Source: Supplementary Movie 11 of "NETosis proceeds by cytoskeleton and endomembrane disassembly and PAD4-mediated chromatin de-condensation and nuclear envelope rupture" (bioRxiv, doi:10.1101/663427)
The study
The authors film human and mouse blood neutrophils and neutrophil-like dHL-60 cells (differentiated human HL-60 leukaemia line) with fluorescent markers, after stimuli that induce NETosis, the expulsion of DNA from the cell, to describe the cellular events involved.

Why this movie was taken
It tests a drug that stabilises actin filaments. dHL-60 cells express actin-mEmerald (labelled G-actin; total actin, filaments and monomers) and are stained with SiR-DNA. Top row: no jasplakinolide. Middle and bottom rows: two cells with 1 µM jasplakinolide (text: 1 h pre-treatment; the label is absent in the first frame). Columns: DIC, Z = 0 µm (coverslip surface); actin in grey, Z = 0 µm; overlay of DIC, actin (green) and DNA (red), Z = +3 µm. 4 µM ionomycin is added when its label appears. Spinning-disk confocal, one frame per 2 min; printed clock -40 to 156 min, with zero set by an event the authors scored, not by drug addition. Scale bars 5 µm.

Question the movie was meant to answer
How do actin, DNA and cell shape behave after ionomycin, with and without jasplakinolide?

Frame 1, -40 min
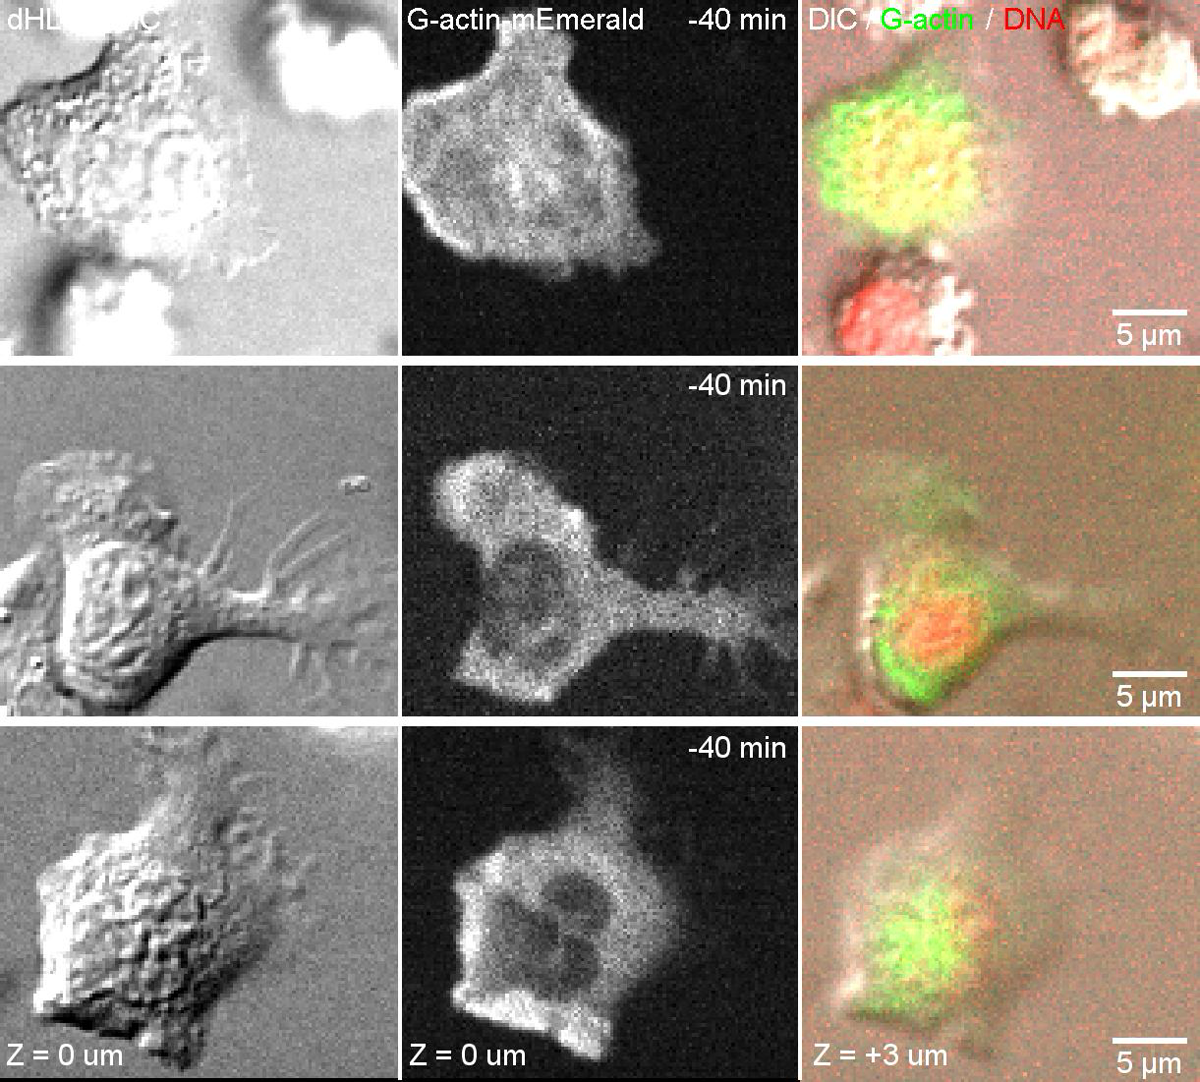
These neutrophil-like cells adhere and crawl by constantly turning over a cortex of actin filaments beneath the plasma membrane, while their DNA stays packed in a lobed nucleus. Ionomycin will carry calcium into them. In other work on neutrophils, that calcium activates PAD4, which citrullinates histones and loosens chromatin, and DNA can escape once the nuclear envelope and plasma membrane give way. Jasplakinolide locks filaments against disassembly, so the experiment asks whether the actin network must come apart for DNA to be expelled. Because actin-mEmerald marks both monomers and filaments, bright edges suggest filament-rich cortex, while diffuse signal may be mostly monomer.

All three cells are still intact, adherent and polarised, and no ionomycin label has appeared. The top cell is spread, with actin concentrated along its margin and a ragged protruding edge. The middle cell has a broad lobe and a long process bearing thin fibres, either filopodia or retraction fibres. The bottom cell gathers actin along one side, and its dark, actin-poor lobes are probably the segmented nucleus. DNA remains compact in the middle cell; in the others the overlay shows its outline less clearly. The lower cells show no obvious jasplakinolide effect, and their exposure at this moment is unclear because the label is absent.

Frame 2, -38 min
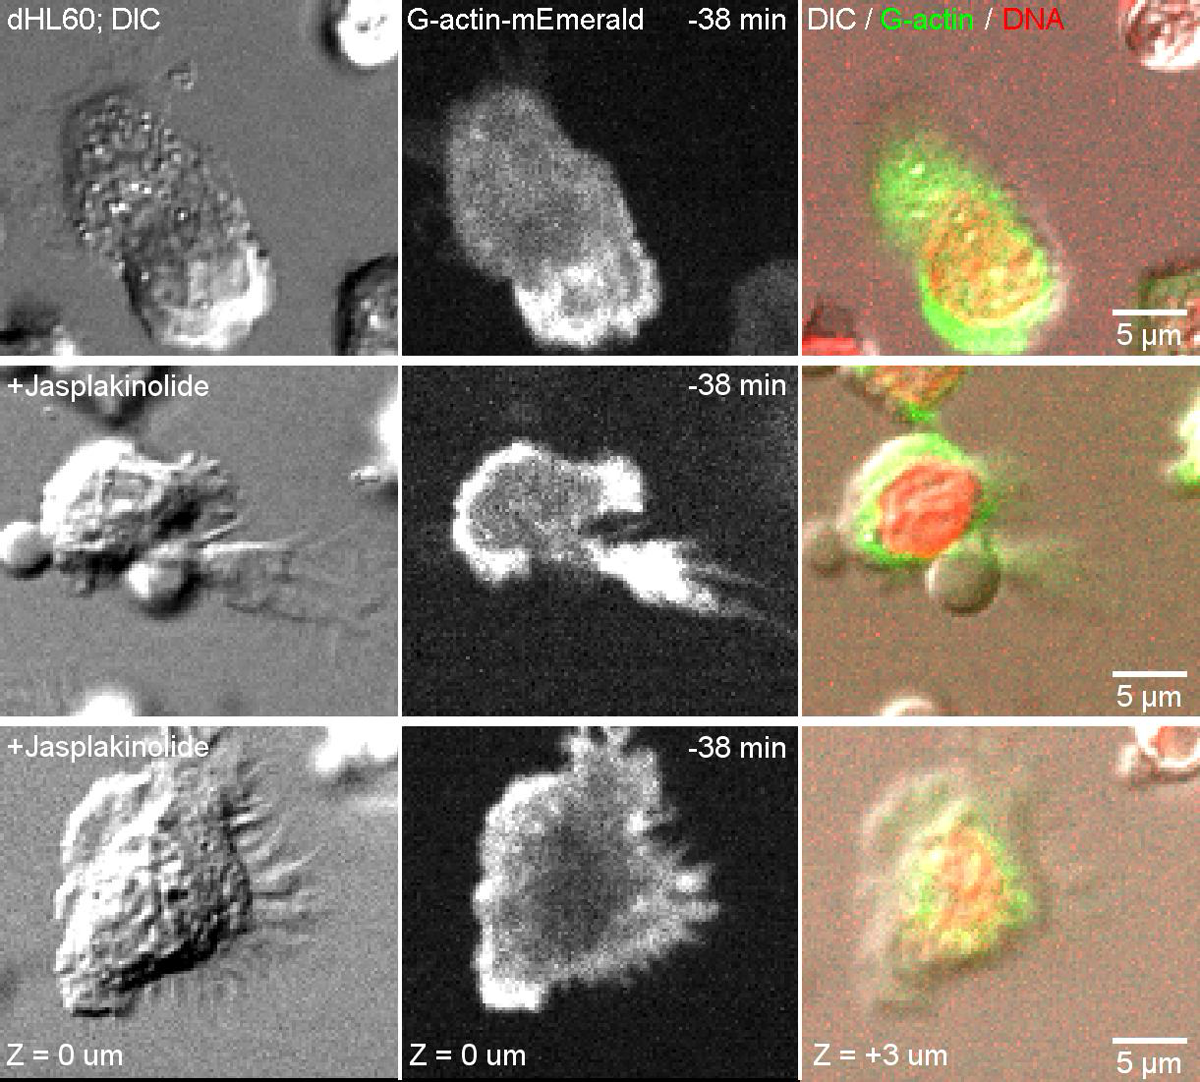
Jasplakinolide has probably shifted the middle cell's actin balance toward stable filaments that are no longer recycled. Its actin-mEmerald now forms a thick, discontinuous cortical band and a dense clump in the process, around a dimmer interior. In other cells, jasplakinolide stabilises filaments and promotes new ones, depleting monomers. The body has rounded and the process has shortened, leaving thin fibres, probably because myosin contracts a network that cannot remodel. Two smooth spheres without clear actin beside it may be blebs where membrane has separated from cortex, or attached vesicles.

The bottom cell responds more mildly, staying spread with an actin-rich margin and short spikes, probably retraction fibres. The untreated cell has elongated and gathered actin at its nuclear end, as ordinary migration could do.

With the drug label now present, the first frame was probably pre-treatment, so these changes may span the hour of exposure rather than two minutes. DNA remains confined within all three cells, and ionomycin is still unlabelled.

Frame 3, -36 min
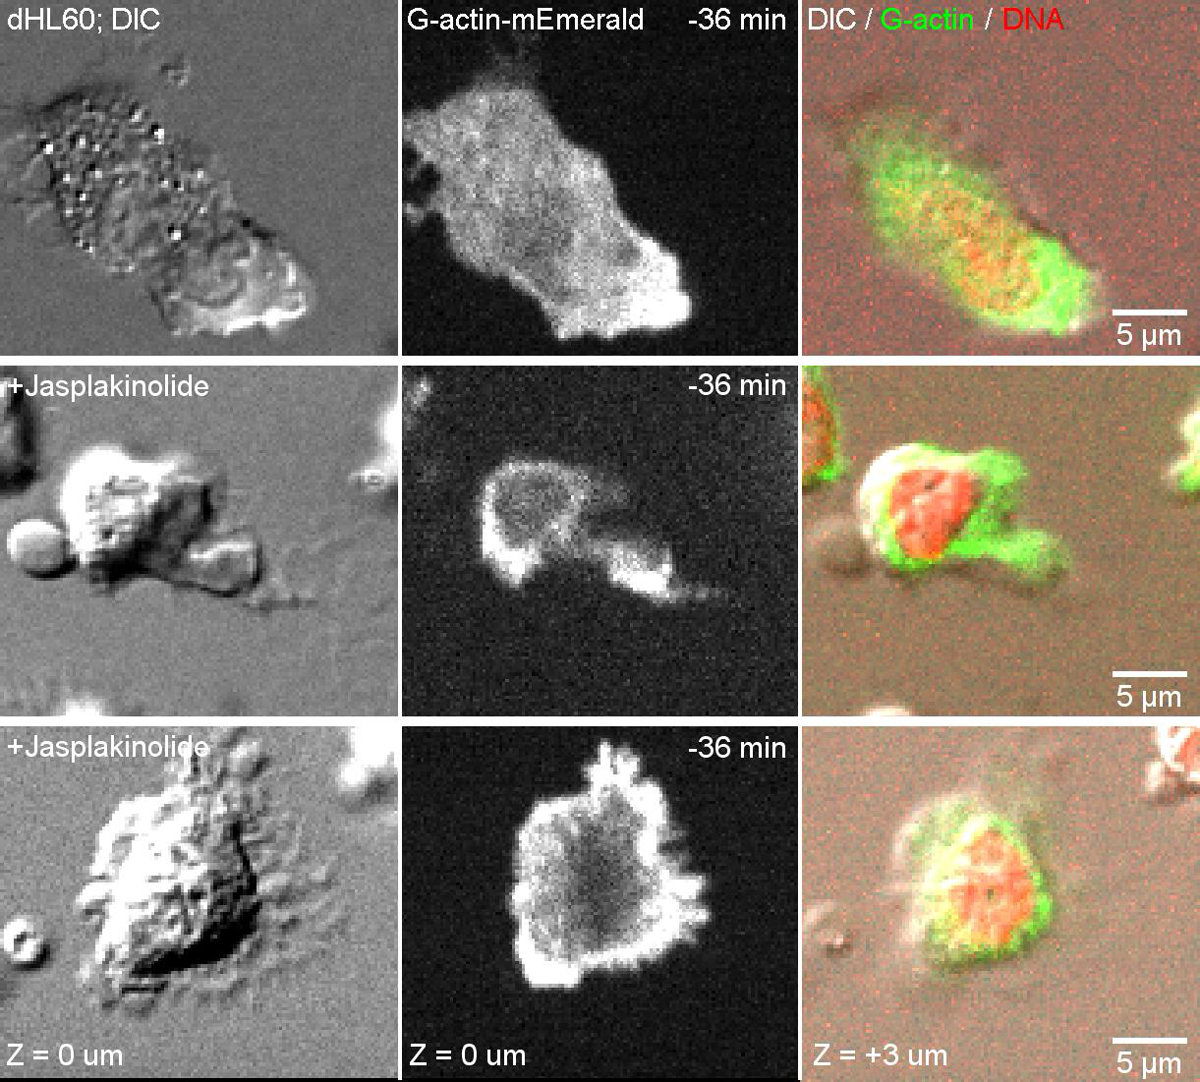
The jasplakinolide-treated cells keep withdrawing from the coverslip, while the untreated cell still remodels its shape. In the bottom cell, actin-mEmerald now forms a thick, nearly continuous rim around a darker centre, and the footprint has narrowed and its spikes have shortened. Stabilised filaments have probably accumulated at the cortex while myosin pulls the margin inward. This cell's response no longer looks mild, as I described it, only later than the middle cell's.

The middle cell has a smaller basal outline and a dimmer rim. Its process has shortened into a blunt, actin-containing bulb and lost most of its trailing fibres. The dimming may mean that cortex has lifted out of the basal plane rather than come apart. One sphere remains beside the body; the other is no longer distinct, so its identity stays unresolved.

The untreated cell lengthens at both ends, concentrating actin at its narrow end and spreading thin ruffles at the other. DNA stays confined in all three, still before the ionomycin label.

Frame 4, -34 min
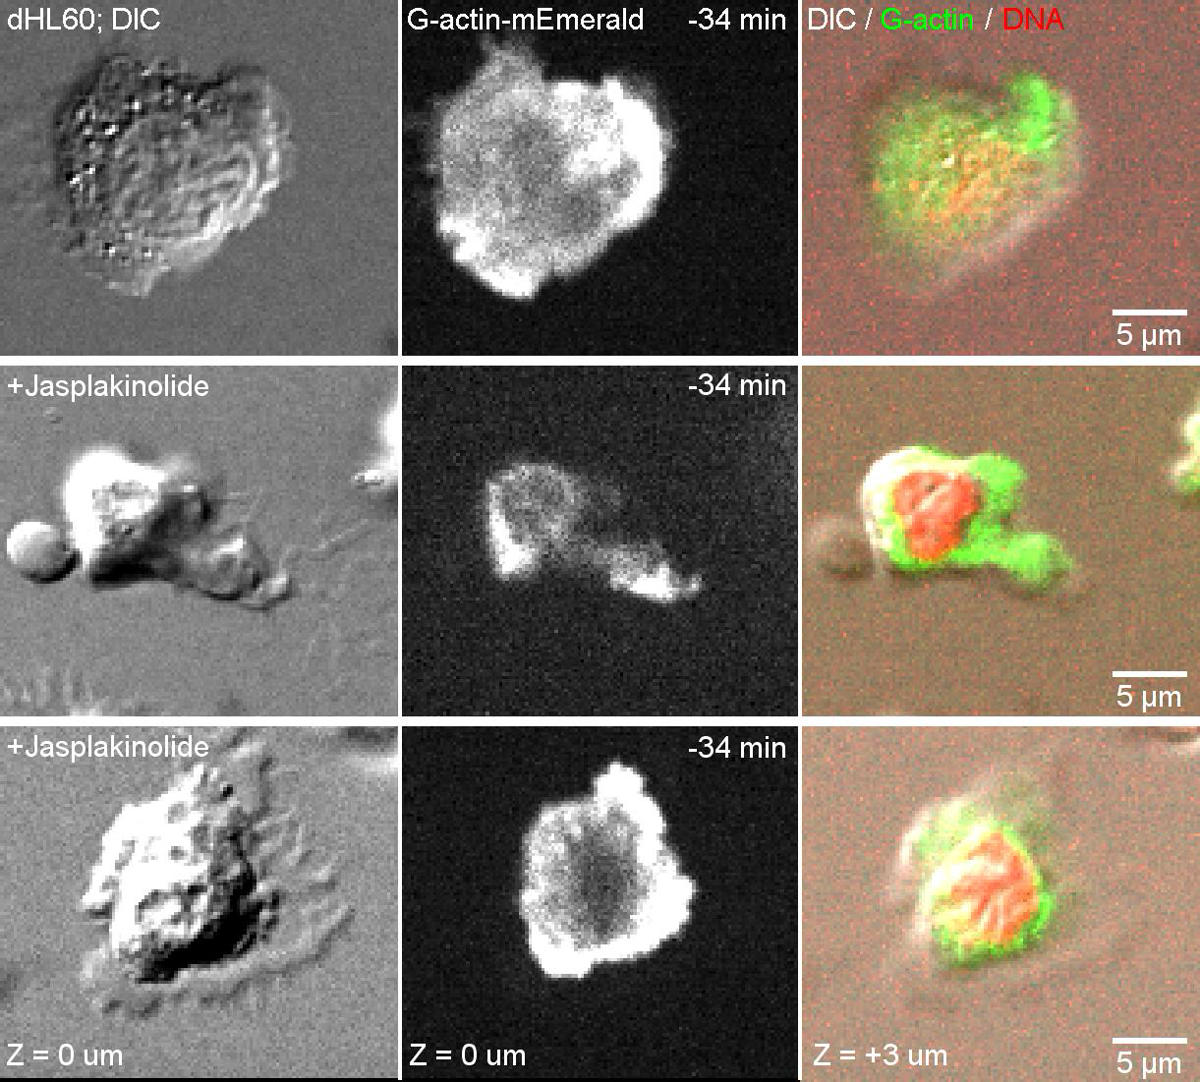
The untreated cell can still dismantle and rebuild its actin network within minutes. In one two-minute interval it gives up its elongated shape for a broad, rounded footprint. The compact actin-mEmerald cap at its narrow end is replaced by a long arc along that side, where DIC shows folded ruffles, and a second actin-rich patch appears on the opposite margin. The cell has probably lost a single axis of polarity and is protruding in several directions, using recycled monomers.

The jasplakinolide-treated cells mostly continue contracting. In the bottom cell, the rim thickens and its spikes merge into a smoother outline, while DIC reveals a scalloped fringe beyond the bright actin. That fringe is probably membrane still attached to the glass after the cortex pulled inward, although actin too sparse to detect could remain in it. The middle cell barely changes; actin stays concentrated along one flank and at the tip of its process.

DNA remains confined in all three cells, with ionomycin still unlabelled, so this remodelling is not yet a NETosis response.

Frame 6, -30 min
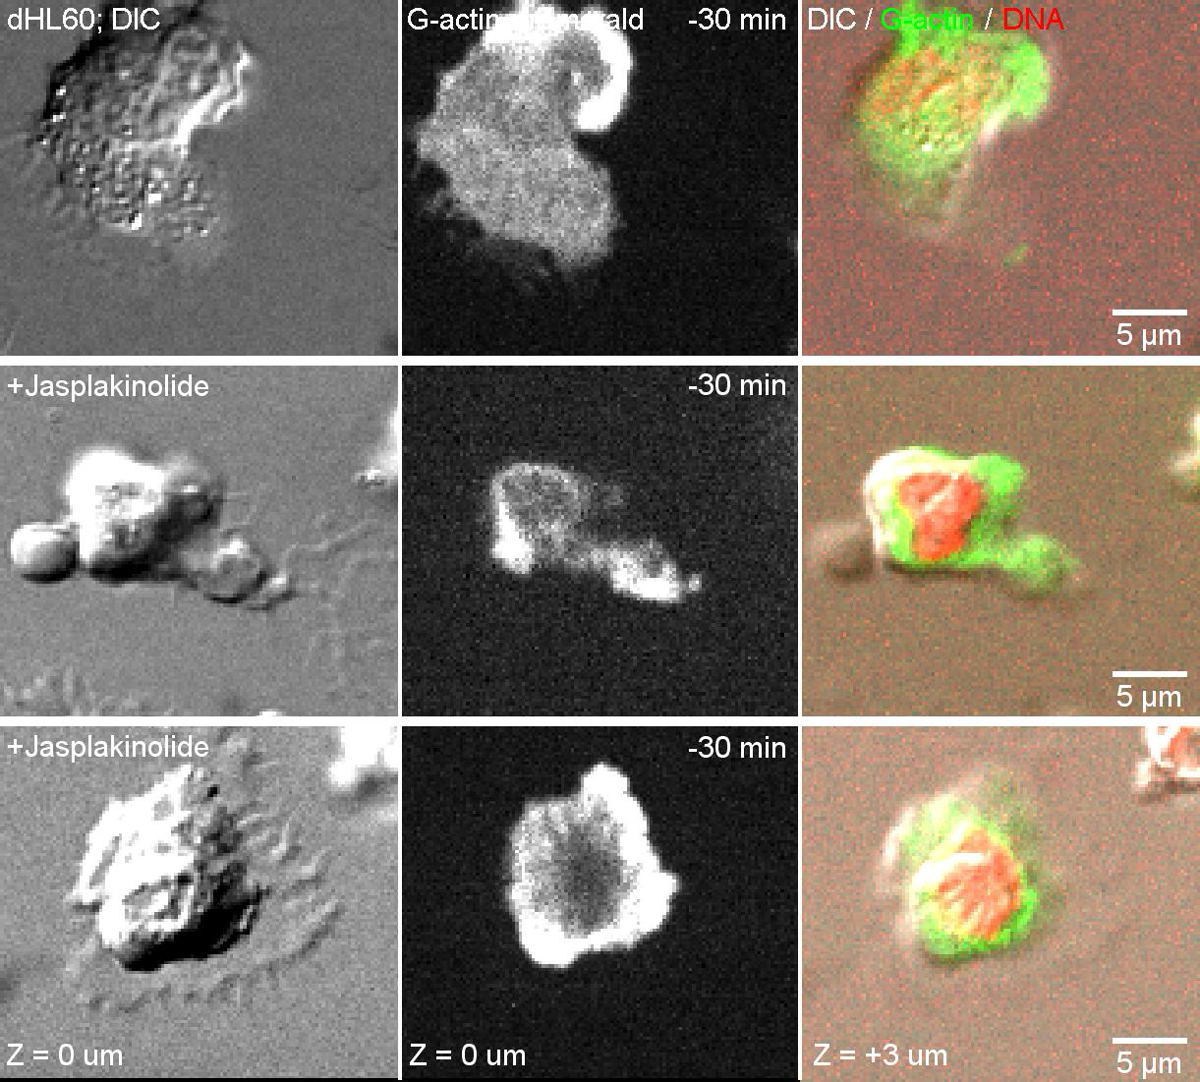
The untreated cell regains a front and a back, then steers, so the loss of polarity I described was brief. By -32 min it has cleared the actin-rich patch from the opposite margin and pushed out one broad lamella filled with actin-mEmerald. By -30 min that front has bent into a bright hooked crescent, while the granular rear holds only even, moderate signal and trails thin fibres, probably retraction fibres left as it pulls off the glass. Such steering probably needs filaments to be severed and their monomers reused at a new edge, with Rac/Arp2/3-driven branching ahead and myosin contraction behind, as in other migrating neutrophils.

The treated cells barely change. The bottom cell keeps its thick actin rim and the membrane fringe outside it, and the middle cell keeps its bright flank and bulb. Their contraction has largely stalled, as expected if a stabilised network has little free actin for new protrusions. DNA stays confined in all three cells, still before ionomycin.

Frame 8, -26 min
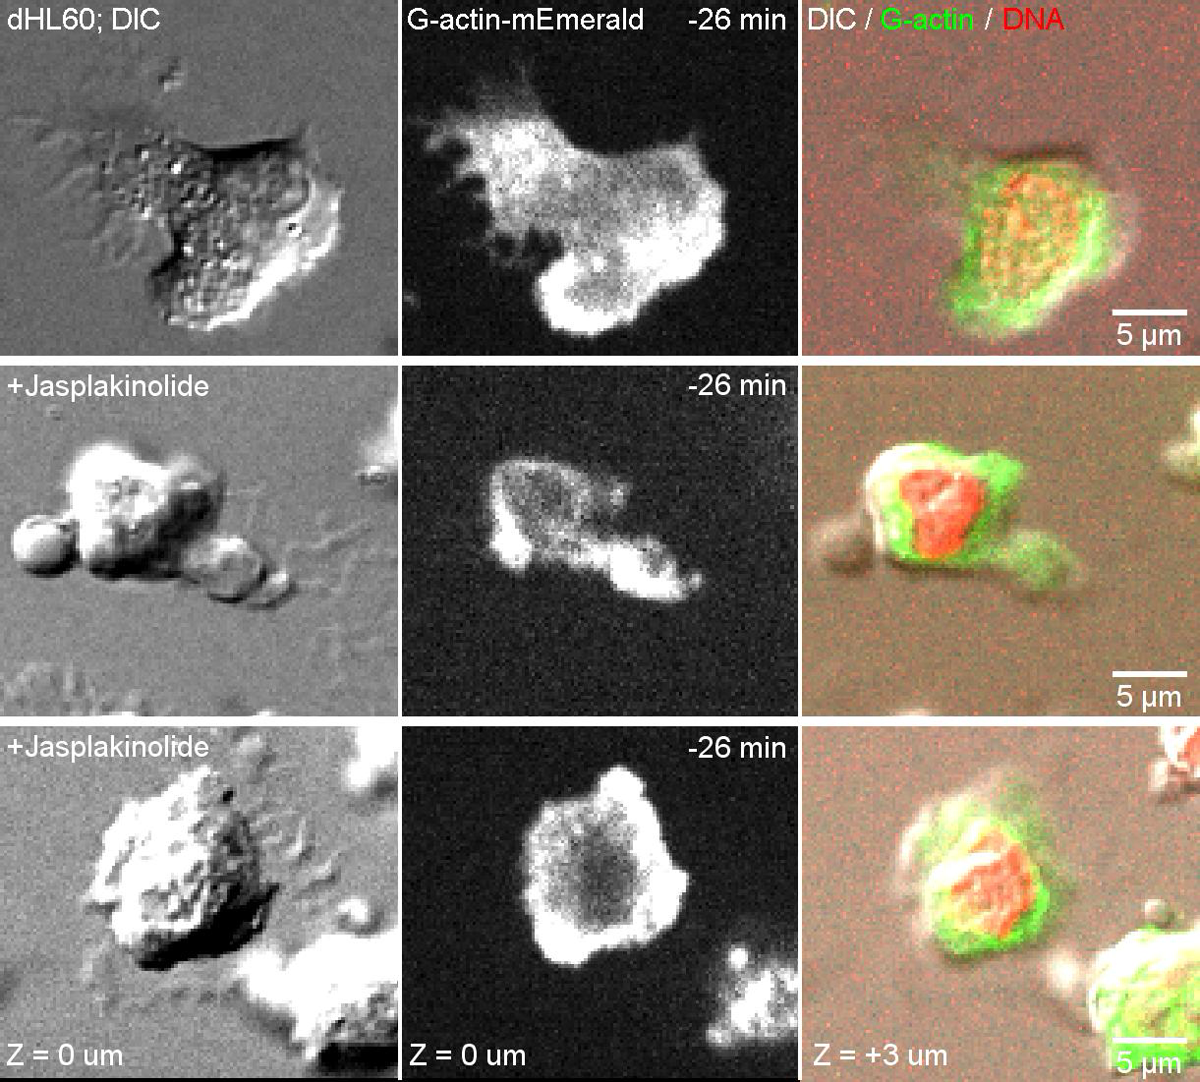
The untreated cell turns its new polarity into net movement: it builds a front, then hauls its body after it. By -28 min the hooked crescent has filled out into a broad actin-mEmerald-rich lamella, sharply divided from the dimmer, granular rear. By -26 min the front has swung around to a long curved edge, and granules and DNA have moved toward it, leaving a narrow tail with frayed retraction fibres. The tail is now bright too, probably because myosin is gathering cortical actin there as it pulls the rear free, although a thicker tail would also hold more labelled actin. Such redirection needs rapid filament turnover.

The two treated cells hold their actin rims and shapes, consistent with stalled remodelling. A rough, actin-positive neighbour enters beside the bottom cell by -26 min; whether it crawled or was carried there is unclear, so drug exposure may not abolish all movement. DNA stays confined in the three cells, with ionomycin still unlabelled.

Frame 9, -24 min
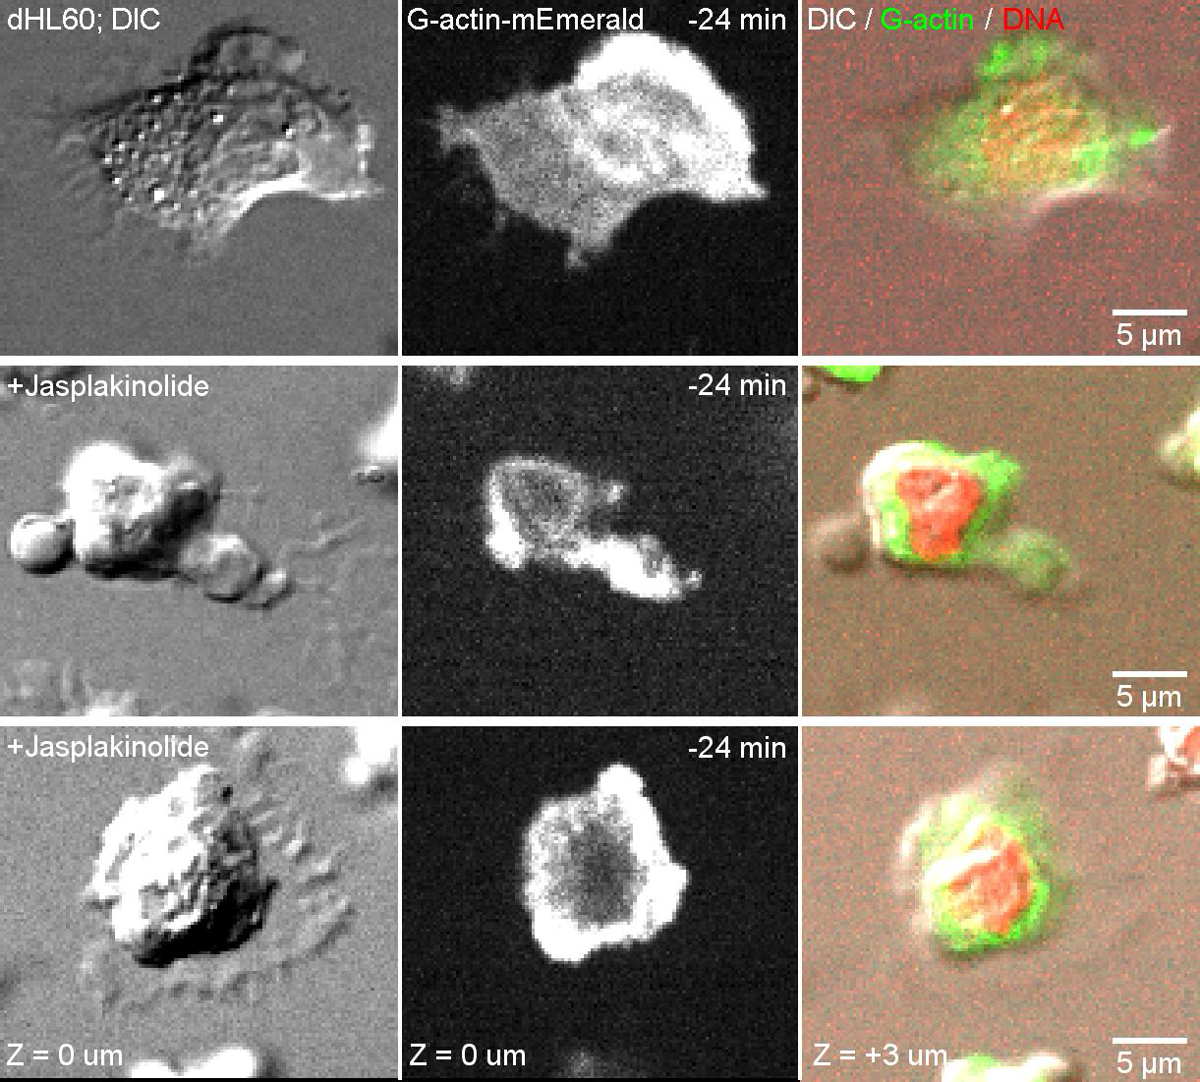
The untreated cell turns again, dissolving one front and building another within two minutes. The lobe of actin-mEmerald-rich lamella that led at -26 min has withdrawn, leaving a concave edge, and a broad bright crescent now occupies the adjacent side, where DIC shows a smooth, granule-free sheet and an upturned ruffle. Branched assembly is probably concentrated there, fed by monomers from the old edge. The granule-filled rear has flattened into a wide, evenly dim region, so the bright tail I linked to myosin contraction was transient. An actin-rich loop lies between front and rear, perhaps a ruffle folding back or cortex pressed around a nuclear lobe.

The treated cells keep their stabilised rims, process and footprints. The neighbour has left the bottom cell's side, exposing more of its membrane fringe; such quick displacement of a rounded cell suggests drift more than crawling, though neither is proven. DNA stays confined in all three cells, with ionomycin still unlabelled.

